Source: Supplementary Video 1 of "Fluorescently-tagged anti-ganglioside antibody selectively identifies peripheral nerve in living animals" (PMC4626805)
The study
The authors inject mice once, into the abdominal cavity, with a mouse monoclonal antibody against the ganglioside GT1b (a glycolipid abundant in peripheral nerve cells) tagged with the red dye DyLight 550 (GT1b-2b-550). They then image tissues at different times to test the antibody as a possible nerve label for surgery.

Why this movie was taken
It is one of three live recordings of abdominal and pelvic organs, made to test video imaging during surgical exposure. It shows the stomach of a live, anaesthetised mouse on day 6 after injection, at 20X magnification, under a fluorescence macroscope (Zeiss Axiozoom V16). Strain and dose are not stated for this clip; the main experiments used wild-type C57BL/6 mice and 500 µg (3 nmol). Red is DyLight 550 fluorescence (562/576 nm), reporting where the injected antibody is. Single panel, no second marker. The animal is breathing, so the tissue may move. No clock or scale bar; frame interval not given.

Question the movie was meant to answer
Where in the exposed stomach is the antibody signal seen, what pattern does it have, and can it be followed in a living, breathing animal?

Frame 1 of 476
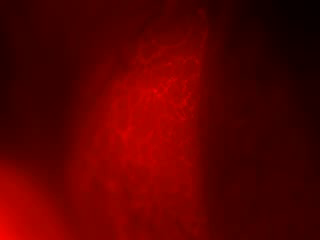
The stomach wall is a muscular sheet with its own nervous system. Vagal and sympathetic fibres enter it, often beside vessels, and meet the myenteric plexus, a mesh of ganglia and axon bundles between the muscle layers that coordinates mixing and emptying. Neuronal membranes carry GT1b on their outer face, so an antibody that leaves the blood or peritoneal fluid can bind without entering the cell, although nerve terminals can then take such antibodies in [PMC4892750]. The experiment asks whether antibody given once, six days ago, still marks such nerves in a moving organ.

At this moment the exposed wall retains DyLight 550 signal in two forms: a broad haze, and fine structure within it. Short, beaded, winding strands form a partial mesh near one margin of the exposed tissue, a branching strand lies deeper in the field, and thin curved strands run toward the narrow end. This fits small nerve bundles or varicose axons, but without a second marker, small vessels or antibody-laden macrophages could look similar. The haze probably combines out-of-focus labelled tissue and autofluorescence. Free antibody may add little by now: in wild-type mice a related antibody, against the ganglioside GD1b, was greatly reduced in the blood within a day [PMC4892750]. The intense, featureless mass nearby is probably a neighbouring organ or fold outside the focal plane, so its brightness is not evidence of nerve labelling. Breathing and contraction cannot be judged from one frame.

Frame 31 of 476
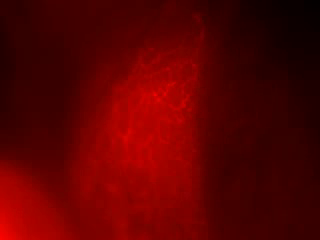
The stomach wall is being moved bodily, while the antibody label stays attached to it. The wall shifts away from its free margin, then farther the other way, and back. It then loses detail briefly, but the mesh and branching strand persist faintly in their usual places beneath an even haze, and the neighbouring mass dims too. Each camera image is held for about five frames, so the wall probably spent part of one exposure at rest and part displaced and out of focus. A quick excursion therefore explains the loss better than antibody leaving the tissue.

Afterwards the mesh and the branching strand have both slid slightly away from the narrow end, by similar amounts and with their spacing unchanged, while the beaded strands beside the free margin have moved less. This suggests a slide of the whole wall with slight tilt rather than a local contraction. Breathing is the likeliest cause, since the diaphragm pushes on the stomach, although handling is not excluded.

Because the mesh keeps its pattern as it travels, its signal is held in tissue rather than drifting in fluid. That fits antibody bound to or taken up by nerves, but vessel walls or resident macrophages would move the same way.

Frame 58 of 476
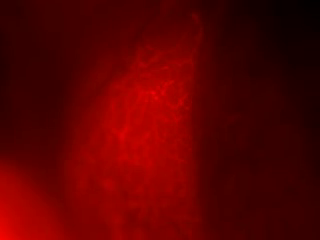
The stomach wall is being pushed from outside and springing back. Soon after the interval begins it shifts sideways, carrying mesh and deeper branching strand together by a similar amount, returns almost to its starting place, and by the end has moved the same way again. Repeated out-and-back motion shared by separate structures fits breathing better than a local contraction, which should draw neighbouring strands together. Without a frame interval, however, it cannot be matched to a breathing rate, and a gastric contraction is not excluded.

In the last excursion the margin moves inward more than the strands within the wall, so the sheet probably also tilts. Strands beside the mesh and toward the narrow end now look more continuous, probably because tilt brings them nearer focus rather than because more antibody binds. The label can thus be followed through at least two movements, with junctions preserved. That supports stable retention in a branching network, but still does not distinguish nerves from small vessels.

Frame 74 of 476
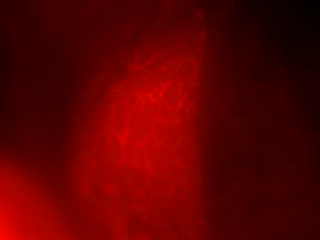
The stomach wall goes through two excursions, and the labelled network comes through both intact. In the first, fine detail nearly vanishes while the mesh and branching strand persist faintly beneath an even haze, as in the earlier loss of detail, and the neighbouring mass dims. The wall was probably displaced and out of focus for part of one exposure, which needs no change in illumination. The strands then reappear with their junctions in place, so no antibody was lost.

In the second, mesh, branching strand and free margin all move away from the free-margin side by nearly similar amounts and blur moderately, as if the whole organ were pushed. By the end the margin has fully recovered, but the mesh and branching strand stop a little short and strands near the narrow end remain soft. The wider gap beside the margin probably reflects residual tilt. The spacing between mesh and branching strand has not changed, so there is no sign of local contraction.

Two excursions in quick succession fit breathing. Because the pattern moves with the wall and returns, the signal appears tissue-held and can be followed between movements, with interruptions. Whether these strands are nerves remains unresolved.

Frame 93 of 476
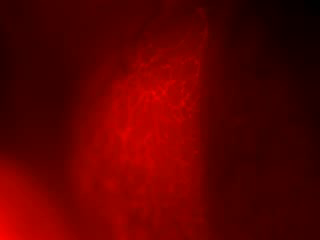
The stomach is thrown out of view by a large, abrupt movement and settles back almost where it began. Before this, the wall only drifts slightly to and fro while the mesh sharpens. Then all strands vanish, the neighbouring mass loses its outline and the bright and dark regions are rearranged, yet the very next camera image shows the wall back. Dimming alone would not rearrange them, so displacement and defocus explain the loss.

A breath is the likeliest cause. In other anaesthetised mice, breathing moved the liver by about a millimetre every one to two seconds [PMC3313950], so an ordinary breath could carry the stomach out of view, and a single image cannot say how deep this one was. The smaller excursions seen earlier may be similar breaths caught at other moments. A touch or stage movement is also possible.

The mesh and deeper branching strand return recognisably, so the antibody stayed in the tissue. Fine strands crossing the narrow end toward the free margin are now clearer, probably because the wall settled at a slightly different focus or tilt. Their branching suits nerve bundles but does not prove it.

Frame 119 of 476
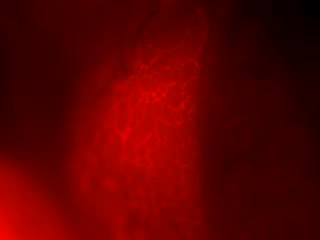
The stomach wall is in a quieter phase, with only small excursions and no repeat of the large jolt. Midway the mesh slides a little toward the free margin and the branching strand creeps toward the narrow end, while the margin itself barely moves; all are nearly back by the end. Gentle tilting driven by breathing probably explains this. The mesh does not tighten progressively, so there is no clear sign of a gastric contraction.

The calmer wall lets more of the network be traced. Loops on the body side of the mesh sharpen midway. By the end, two limbs can be followed from the branching strand toward the mesh, while strands at the tip of the narrow end have softened. Focus reaching different parts of a curved wall explains this better than antibody redistribution. The limbs suggest the two structures may belong to one network, although overlap at different depths could mimic a connection. Looping, beaded strands suit nerve bundles, but small vessels also form loops, so their identity remains open.

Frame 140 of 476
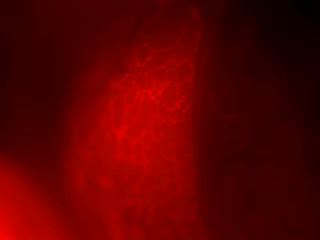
The stomach wall is thrown out of position by a second large jolt, then recovers quickly. Early on, the blurred wall lies well away from its free-margin side, and the neighbouring mass retreats with it. The displaced position fills a single camera image, and the next shows the wall almost at its starting place, so neither the length of the jolt nor any hold within it can be read. The same direction and recovery, now seen again, make a breath more likely than an accidental touch, with the diaphragm probably carrying the organs through the focal plane.

After a short rest, the wall makes a smaller excursion the same way. Mesh, branching strand and free margin travel by nearly similar amounts, so this is mostly bodily displacement, without the local tightening expected of a gastric contraction. It may be a similar breath caught at another moment rather than a shallower one.

The limbs running from the branching strand toward the mesh reappear in the same arrangement. That modestly strengthens the case for one connected network of tissue-held antibody, although overlap at different depths, and vessels rather than nerves, remain possible.

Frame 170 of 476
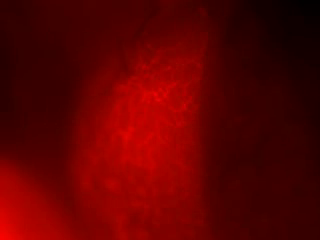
The stomach wall is driven through another large excursion, then settles through a smaller one. At first the wall drifts toward its free margin, finishing its recovery from the previous displacement. Around the middle of the interval it shifts away from that margin and toward the narrow end, the strands smear and the neighbouring mass retreats with it; in the next camera image both have returned.

In the smaller excursion that follows, mesh, branching strand and free margin all move inward by similar amounts, so the wall mostly slides as a unit, and then recover. These two excursions and the one before them are evenly spaced, about three camera images apart, although their sizes differ. That suggests one regular rhythm, probably breathing, with the camera catching each breath at a different point. It favours breathing over handling, though without a clock the rate is unknown.

Just after the larger excursion, a beaded arc beside the free margin is especially crisp, then softens as focus changes. The beads could be varicosities, small ganglia or antibody-laden macrophages; with no scale bar these cannot be separated. The arc and mesh keep their arrangement, which again supports tissue-held antibody.

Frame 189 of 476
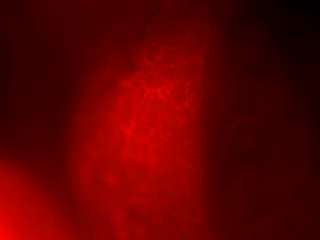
The stomach wall comes to rest long enough to show how its labelled strands are organised, then is pushed again. While it is nearly still, the antibody signal resolves into slender strands running roughly parallel from the mesh into the body of the wall, and a limb of the branching strand can be followed up to the mesh. In the stomach, nerve bundles within the muscle often run alongside the muscle fibres and join the myenteric mesh, so this pattern suits intramuscular nerves. Muscle capillaries can also run parallel and cross-link, so it does not settle identity.

Late in the interval the free margin, mesh and branching strand move sharply inward together, by nearly the same amount, and fine detail smears. The margin then recovers, but both structures remain slightly nearer the narrow end. The push comes about four camera images after the last one, close to the recent spacing, so it is probably the next breath caught partway. Shared travel means the organ is carried bodily rather than contracting. Returning strands show the antibody was not lost.

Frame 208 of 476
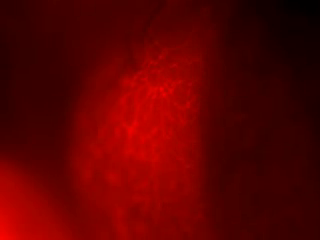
The stomach wall makes a slow slide and a small tilt, without a deep jolt. Mesh and branching strand first move together away from the narrow end, pause, then return. The free margin dips inward late and recovers, leaving the mesh slightly closer to it. Shared movement fits shallow breathing. The narrowed gap could reflect tilt foreshortening the curved wall, and a weak local contraction is not excluded, although the mesh itself does not tighten.

During the pause, antibody-bearing beads near the free margin resolve into an arc. After the tilt they soften, while strands fanning from the mesh into the body and the fork of the branching strand stay traceable. Focus therefore explains the exchange, not antibody moving between sites.

A dark, winding line beside the narrow end is now clearer. It may be a blood-filled vessel absorbing light, or simply a fold. If it is a vessel, not every vessel is labelled, which would weakly favour nerves, but small vessels remain possible.

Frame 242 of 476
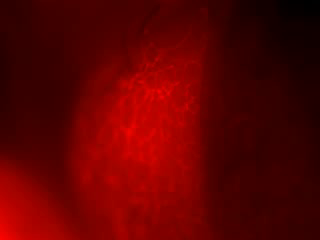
The stomach wall is thrown out of view by a large jolt late in the interval, then settles with its narrow end in better focus. It is nearly still at first. Midway the free margin makes one small move inward and recovers, while the mesh and branching strand hardly follow. Later margin, mesh and branching strand move inward together, and in the next camera image every strand has vanished, the neighbouring mass has lost its outline and a dark hollow lies where labelled wall had been. One image later the wall is back close to its resting place. A small shift leading straight into a jolt suggests that small and large excursions can be stages of one breath. The mesh does not tighten, so a gastric contraction again finds no support.

By the end, antibody-bearing strands at the narrow end resolve into small closed loops, with a thin strand running from them toward the free margin, while the branching strand and the fibres fanning into the body soften. This opposite change across the wall indicates tilt or a depth shift rather than new binding. Closed, cross-linked loops suit a nerve plexus, but capillaries also form them.

The dark winding line sharpens with these loops and shifts the same way, so it probably lies at a similar depth. It stays unlabelled, but whether it is a vessel or a fold is still unclear.

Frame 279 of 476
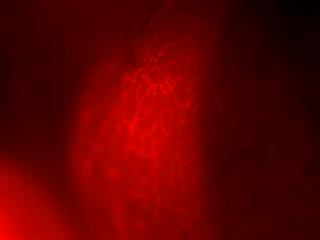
The stomach wall makes two slow slides toward its narrow end, without a deep jolt. Mesh and branching strand travel together, slip partly back, then travel again, finishing slightly beyond their starting place. Spacing between them barely changes, so the tissue shows no clear shortening. The neighbouring mass hardly moves, unlike in the jolts, which weakens the link to a large diaphragm movement. Shallow breathing probably still drives the slide, but gastric muscle pulling from outside the view is possible.

Focus now passes back to the body: antibody-bearing fibres fanning from the mesh sharpen and can be followed farther, while the narrow-end loops and their strand toward the free margin soften. The same elements return in the same arrangement, supporting stable retention in a layered or curved network.

A second dark line becomes traceable roughly alongside the first. They could be paired vessels, as an artery and vein often run together, or two edges of a fold; neither identifies the labelled strands.

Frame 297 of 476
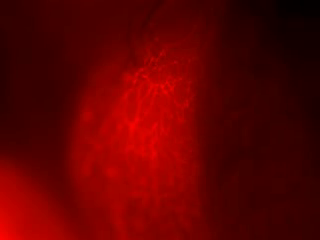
The stomach wall is carried through another jolt, then settles into its clearest view yet of how the labelled strands connect. Early on, mesh, branching strand, both sides of the wall and the neighbouring mass all move away from the free-margin side while fine strands blur, again favouring a breath over gastric contraction. The wall slides back quickly, but the strands sharpen only later, so it probably takes longer to settle in depth or tilt than sideways.

Once the wall is quiet, two limbs can be traced from the branching strand to the mesh, enclosing a long, narrow loop, and several short strands radiate from the mesh into the body. The spacing between branching strand and mesh stays almost the same at rest and while the wall is displaced, which makes chance overlap at different depths less likely and modestly supports one connected network holding the antibody. Converging strands with cross-links suit nerve bundles joining a plexus, but a microvascular network could look similar.

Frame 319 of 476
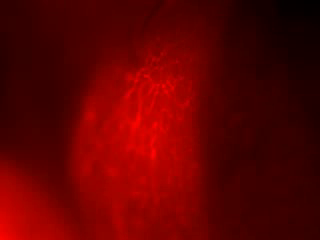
The stomach wall slides to and fro once, then nearly drops out of view and returns with a different depth in focus. Mesh and branching strand first move together away from the free-margin side and toward the narrow end, the margin following, and then recover, as in a breath caught partway. Later the strands fade and the neighbouring mass dims, but the wall's blurred outline and traces of strands stay in their usual place. As in the first losses of detail, the camera probably averaged a moment at rest with a moment of large displacement, so this need not be a different kind of movement from the larger jolts.

Afterwards the antibody-bearing limbs between mesh and branching strand are slimmer and more continuous, and another strand can be followed from the mesh into the body. Strands near the free margin at the narrow end have softened, so a new focus or tilt explains this better than added binding. The spacing between the fork of the branching strand and the mesh is nearly unchanged, so there is no sign of local contraction. The same junctions survive, supporting one tissue-held network, but not proving that it is neural.

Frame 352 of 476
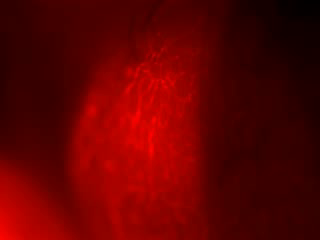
The stomach wall is thrown out of view by two jolts in this interval and returns after each. In the first, every strand all but vanishes, the wall's glow shifts away from its free-margin side and the neighbouring mass dims, though traces of the resting wall remain, so the camera probably caught the movement partway. The wall reappears almost in place. It then shifts slightly inward and toward the narrow end, and the second jolt follows at once: the glow leaves its usual place, the mass loses its outline and a dark hollow replaces the labelled wall. One camera image later the wall is back.

The jolts are three camera images apart, close to the spacing of earlier excursions, so both fit regular breathing rather than handling. A small shift again leads into a jolt, as if it were the start of the same breath. Without a clock the rate stays unknown.

Between and after the jolts, mesh and branching strand move by similar amounts. By the end a lengthwise antibody-bearing strand in the body looks more continuous, while the mesh and its limbs soften, which fits changing focus. The same junctions survive, supporting tissue-held label without settling nerve versus vessel.

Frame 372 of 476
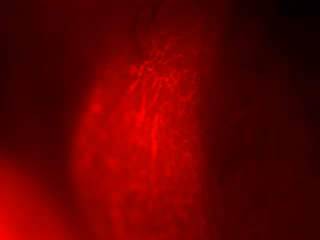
The stomach wall rests almost still, is thrown out of view by another jolt, and returns in a new tilt and focus. Beforehand it makes only a small sideways step away from its free margin, and the jolt follows in the next camera image, so the step was probably the start of the same movement. During the jolt the bright and dark regions are rearranged and the neighbouring mass loses its outline, again favouring a breath over exposure change or local contraction.

On return, the strands lie nearer the free margin, which itself has hardly moved, so the wall has probably tilted. The mesh, narrow-end loops and beaded arc all sharpen, and small antibody-bearing beads appear lower along that margin. The arc was also crisp after an earlier jolt, so the antibody is probably fixed at these sites and revealed when breathing brings them into focus. The paired dark lines are clearer but remain unlabelled. Nerve identity remains unproven.

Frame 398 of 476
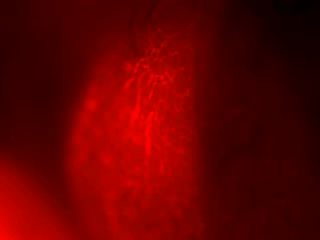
The stomach wall finishes settling from the last jolt, then makes two small excursions with no new jolt. The strands first drift away from the free margin, which itself barely moves, so the tilt left by the jolt is probably relaxing. Then margin, mesh and branching strand move inward together by similar amounts and recover. By the end they are shifting slightly inward again, and the network has crept a little nearer the narrow end. The neighbouring mass stays almost still. The excursions come about three to four camera images apart, the spacing seen before, so they are probably breaths caught away from their peak rather than necessarily shallow ones. The mesh does not tighten, so there is no sign of gastric contraction.

The antibody-bearing mesh stays sharp throughout, while beads lower along the margin soften and the branching strand becomes crisper. Small focus changes explain this, and the unchanged junctions again support tissue-held label without identifying it as neural.

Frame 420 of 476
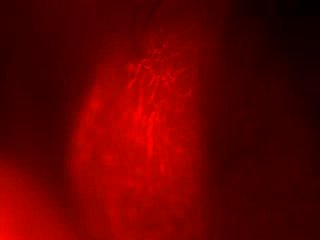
The stomach wall is thrown out of focus by two jolts close together, recovering most of its position and pattern after each. In the first, which follows straight on from the small inward shift, all strands vanish and the bright and dark regions rearrange. The wall returns slightly toward its free-margin side, then drifts back while the mesh, limbs and beaded arc stay clear. In the second, wall and free margin shift away from that side and the strands smear, but the blurred outline survives. The two are about three camera images apart, the spacing of earlier excursions, so both fit breathing, the milder one probably caught partway, though a touch is possible.

By the end the whole wall, including mesh, branching strand and free margin, lies slightly farther toward its free-margin side than at the start, having recovered from the shift that led into the first jolt. Narrow-end strands and the arc soften, but the limbs and the branching strand persist. Antibody therefore stays in tissue through repeated displacement, allowing interrupted tracking; nerve identity remains unproven.

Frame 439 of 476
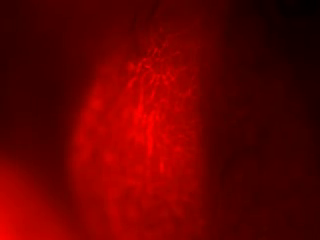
The stomach wall makes one small drift and one quicker shove, with no new jolt, and the labelled network sharpens as it settles. The wall first eases toward its free margin and back. Later it moves the opposite way as a unit, with mesh, branching strand, blurred far edge and free margin travelling by broadly similar amounts, then largely recovers. Spacing is preserved, so a breath pushing the organ fits better than gastric contraction.

By the end, antibody-bearing loops at the narrow end and short, wavy strands between the branching strand and the free margin are clearer, as are the unlabelled dark lines. Joint sharpening of labelled and unlabelled structures points to focus rather than new binding. Around the mesh, strands radiate from a ring-like centre. Nerve bundles meeting in a plexus could look like this, but so could converging small vessels.

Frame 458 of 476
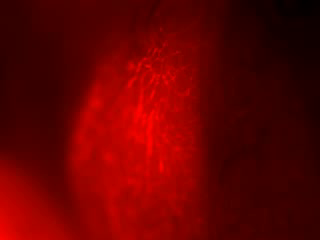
The stomach wall rests almost motionless, is thrown out of view by one more jolt, and is back in the next camera image. During the rest, the mesh, branching strand and free margin hold nearly the same places. Then every strand vanishes, the neighbouring mass loses its outline and a dark hollow lies where labelled wall had been, so the organs have moved rather than simply dimmed. The jolt comes about four camera images after the previous shove, near the spacing of earlier excursions, so it is probably the next breath in a regular series rather than a rare deep one, although a touch is not excluded.

The wall settles almost exactly where it began, without the obvious residual tilt left by some earlier jolts. Antibody-bearing strands near the free margin now form a crisp, curved loop beside the mesh, while faint crosswise texture lower in the body softens. This probably reflects a small change in depth. The ring-like centre, radiating strands and limbs persist, showing again that the label is held in tissue and can be found after each interruption; nerve identity still needs a second marker.

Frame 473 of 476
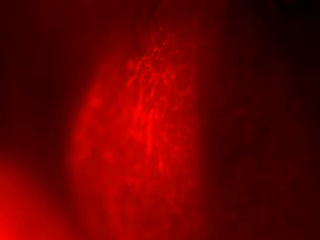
The stomach wall stays in a quiet phase almost to the end of the recording, with no jolt and no local shortening. The mesh, its limbs and the free margin hold their places, and the lower tip of the branching strand creeps only very slightly toward the narrow end, too little to call a contraction. The wall is probably between breaths or caught near rest.

Antibody-bearing loops at the narrow end become a little clearer, while the curved loop and short wavy strands near the free margin soften. A small change in depth explains this exchange better than redistribution of antibody.

Across the movie the network has also changed slowly: the lengthwise spacing between mesh and branching strand is now about 16% shorter than at the start, while their crosswise spacing is about a tenth wider. A gradual roll of the curved wall, with foreshortening, probably explains this, but slow shortening of gastric muscle is not excluded.

The limbs and junctions have nevertheless returned after every jolt, so the antibody appears held in one branching network that can be followed, with interruptions, in a breathing mouse six days after injection. The pattern suits nerve bundles joining a plexus, but small vessels or antibody-laden macrophages are not excluded without a second marker.

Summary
The stomach wall acts as a soft sheet that holds injected antibody while outside forces, probably breathing, move it. GT1b lies on the outer face of neuronal membranes, so bound antibody should move with the tissue, as the signal does. At frame 1, six days after injection, antibody marks a beaded mesh, a branching strand and thin fibres within a broad haze. Small slides and tilts alternate with jolts that briefly erase detail, for example between frames 74 and 93, 119 and 140, 208 and 242, 279 and 297, 319 and 352 (twice), and 439 and 458. Each jolt fills one camera image, held for about five frames, and the pattern returns after each. Small and large excursions share one rhythm, about every 3.4 images (16 frames), and small shifts sometimes lead straight into jolts. They are therefore probably regular breaths caught at different points rather than separate shallow and deep ones. The rate is unknown without a clock, and sparse sampling could disguise a faster rhythm.

A slower change runs beneath this. The network drifts toward the narrow end, its lengthwise spacing shortens by about 16%, and the wall signal brightens by about 18% and sharpens while the neighbouring mass stays steady. Rolling or tilting of the wall into focus probably explains this; slow gastric shortening is not excluded. I saw no rhythmic gastric contraction and no overall fading of the label.

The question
The movie answers this partly. Antibody signal is seen in the exposed wall, most distinctly toward the narrow end, as beaded loops (frames 119 and 242) and as strands radiating into the body (372 and 473), over diffuse background. It can be followed with interruptions: the network reappears after repeated jolts, including those before frames 93, 242 and 458. The mesh and branching strand can be followed from start to end, but finer strands are matched less surely because tilt and focus changed. The authors' caption calls this a nerve network, and their companion recording of the small intestine shows a regular labelled lattice, as expected of a nerve plexus. That supports the reading, but no second marker, unlabelled animal or control antibody here excludes small vessels, macrophages or autofluorescence. Tissue layer and size are also unresolved.

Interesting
First, strands converge on a ring-like centre (372, 473). This could be where an extrinsic nerve enters the plexus, or where a vessel branches. I am confident of the pattern but not its identity; co-staining cleared tissue for a pan-neuronal marker such as PGP9.5 and an endothelial marker such as CD31 would test it.

Second, paired dark lines beside the narrow end stay unlabelled (372, 473). If they are vessels, antibody does not mark every vessel. Arteries within the rat stomach wall carry perivascular nerve fibres [PMC8976817], so any nerves around these lines are either too fine to see here or unlabelled. They may be folds, so confidence is low. Injecting a fluorescent lectin into the blood would show which.

Third, much of the signal is beaded (1, 119). Beads could be varicosities, small ganglia, macrophages, or antibody taken into endosomes, as happens to a related anti-ganglioside antibody at motor nerve terminals [PMC4892750]. Beading is fairly clear, though coarse resolution may exaggerate it. Confocal imaging with neuronal, lysosomal and macrophage markers, alongside an isotype-control antibody, could separate these.

